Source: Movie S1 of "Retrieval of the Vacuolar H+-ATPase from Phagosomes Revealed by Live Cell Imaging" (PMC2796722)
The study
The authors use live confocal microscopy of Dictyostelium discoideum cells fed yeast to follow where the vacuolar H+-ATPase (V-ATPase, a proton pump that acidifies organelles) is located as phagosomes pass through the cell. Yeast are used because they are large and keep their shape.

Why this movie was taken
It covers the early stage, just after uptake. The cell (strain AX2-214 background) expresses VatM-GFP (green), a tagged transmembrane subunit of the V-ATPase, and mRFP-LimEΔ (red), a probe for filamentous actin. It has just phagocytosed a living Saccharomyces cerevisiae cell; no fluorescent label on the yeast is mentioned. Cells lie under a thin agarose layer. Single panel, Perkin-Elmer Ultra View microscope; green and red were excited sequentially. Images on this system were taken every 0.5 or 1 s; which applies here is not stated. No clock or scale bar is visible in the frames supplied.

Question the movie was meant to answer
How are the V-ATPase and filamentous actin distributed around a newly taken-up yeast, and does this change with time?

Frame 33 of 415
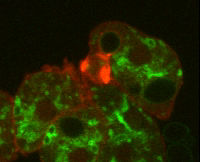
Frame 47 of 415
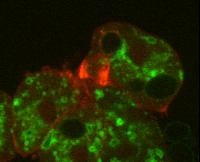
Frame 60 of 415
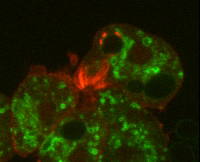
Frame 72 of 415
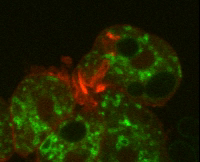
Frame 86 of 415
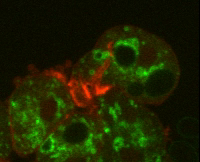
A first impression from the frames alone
Actin patches re-form on a largely uncoated phagosome just before it jumps into the nucleus. Seen: LimE fades to a halo, then several bright patches appear on the outer side (47-60). The notes place an inward jump of about half a yeast width at 62-66. At 71-72 LimE patches and a diffuse LimE wedge lie behind the displaced yeast, and the nucleus is indented. The order and geometry suggest patchy actin assembly pushes the phagosome, but motors, cytoplasmic flow or release of a tether could do the same. One event cannot establish cause.

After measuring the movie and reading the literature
Swallowed yeast snaps out of actin cup
In one filmed amoeba, actin spots built up for several seconds on the outer side of a freshly swallowed yeast, which then shot inward by about three-quarters of its width in about two seconds, leaving the spots behind; what drove it was not tested.

The cause of this movement cannot be tested with the material, and the sequence did not repeat in the one other usable uptake (S6, 0 of 1). What follows concerns one yeast in one cell.

The first reader's observation holds. The actin coat left from uptake fades to near cytoplasmic level by about frame 30-45. Discrete LimE spots then emerge on the side of the yeast away from the nucleus and brighten until about frame 57-62, while the nuclear side stays dim. The yeast, almost still until then, moves 14 px toward the nucleus within frames 63-67, about 0.8 of its diameter rather than 'half'. With about 0.5 s per frame, inferred from the paper's 37 s panel, this took about 2 s; the peak of about 2 um/s rests on an approximate scale. The large vacuole stays still and the yeast keeps its radius, so drift and gross focus change do not explain it.

The new measurement is that the bright patches do not travel with the yeast. Three outer spots shift at most 2 px during the jump and preserve its former outline. Movie S10 differs: there actin stays against the rear of a moving vacuole. A yeast expelled or released from a nearly stationary actin cup fits this best.

Several measurements count against a clean story. The patches creep inward slowly before and after. A LimE wedge touches the yeast's rear and may be a short tail, although it rises mostly during and after the motion. VatM on the leading side rises over the same period as the patches, as a microtubule pull would allow. The nucleus, displaced about 6 px during the jump, may have started shifting earlier, at frames where its outline was poorly segmented. In S6 the new yeast shifts and tumbles after its coat is gone without a trailing actin cap. So 'patchy actin pushes the phagosome' is only partly supported, and dynein pull after tether release remains a serious rival.

The source paper already says of this movie that the phagosome is 'propelled away from the site by the formation of an actin tail'. Its 37 s panel shows the patches behind the yeast, although the legend says the filaments have disappeared. Late discontinuous actin assembly on phagosomes is also reported. What remains is the resolved timing and the lagging patches in one event. Opened literature on dynein-driven transport of large phagosomes and on actin at yeast cups does not describe it in the passages read.

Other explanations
1. Dynein pull toward the centrosome beside the nucleus after a last tether lets go (about 0.3). For: the paper says (citing earlier work on bacteria) that new phagosomes move along microtubules to the cell centre; VatM membranes gather on the leading face before the jump; in S6 the new yeast shifts and tumbles after its coat is gone without a trailing actin cap, though S6 appears more coarsely sampled and its track is noisy at frames 80-82, so speeds are not compared. Against: leading membranes and nucleus are flattened. Untested: no microtubule label.
2. Cytoplasmic flow or cortical squeezing of the bulge (about 0.15). For: the nearby plasma membrane slowly retracts. Against: retraction is slow and continuous; the large vacuole stays still through the jump.
3. Short actin tail pushing continuously, as the authors say (about 0.2, overlapping the main explanation). For: LimE wedge in contact with the yeast's rear, base spot brightening 102->159, trailing ring above leading ring, wedge still rising during the second shift at 73-80. Against: the bright patches stay behind, unlike the actin against the vacuole rear in S10, and the wedge rises with or after motion, not before.
4. Focus change, drift, splice or plasma-membrane patches (about 0.03). Against: checks. A z component is not excluded.

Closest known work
NEAREST, opened: PMC2796722 (the source) already states actin-tail propulsion of this phagosome and shows the trailing patches at 37 s. Left as new: only the resolved timing in one event (coat fades, patches re-form one-sidedly, snap of about 0.8 diameter in about 2 s, patches lag behind).
- PMC5719076 (opened, passages): 3 um phagosomes in macrophages move to the nucleus at about 2.3 um/min effective velocity; its abstract gives dynein a larger role for large phagosomes. Same: inward transport of a similar load. Differs: much slower average, no release snap in passages read.
- PMC3022777 (opened, passages): actin and coronin at cups on budded yeast in Dictyostelium. Differs: uptake stage; no later jump in passages read.
- PMC2738636, PMC2737101 (not opened): beads breaking out of actin shells by symmetry breaking; simulated or in vitro.
- PMC4752818 (not opened): dynein clustering on phagosomes; supports the motor rival.

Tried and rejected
- Stage drift, focus, splice: not supported.
- Comet-like tail made of the outer patches: rejected by tracking, with S10 as the visible positive example. A short tail made by the wedge is not rejected.
- Plasma-membrane patches: rejected in this plane only.
- Repeat in S6: not found (0 of 1); residual actin streaks fade without a matching jump.
- Scale bar in an enlarged crop: missed the bar, so um values are approximate.
- Seven literature searches gave no closer match among titles and abstracts in the openly licensed set.
- Not run: patch-to-jump alignment over many uptakes, 3D position, any inhibitor or tubulin test; the material does not allow them.

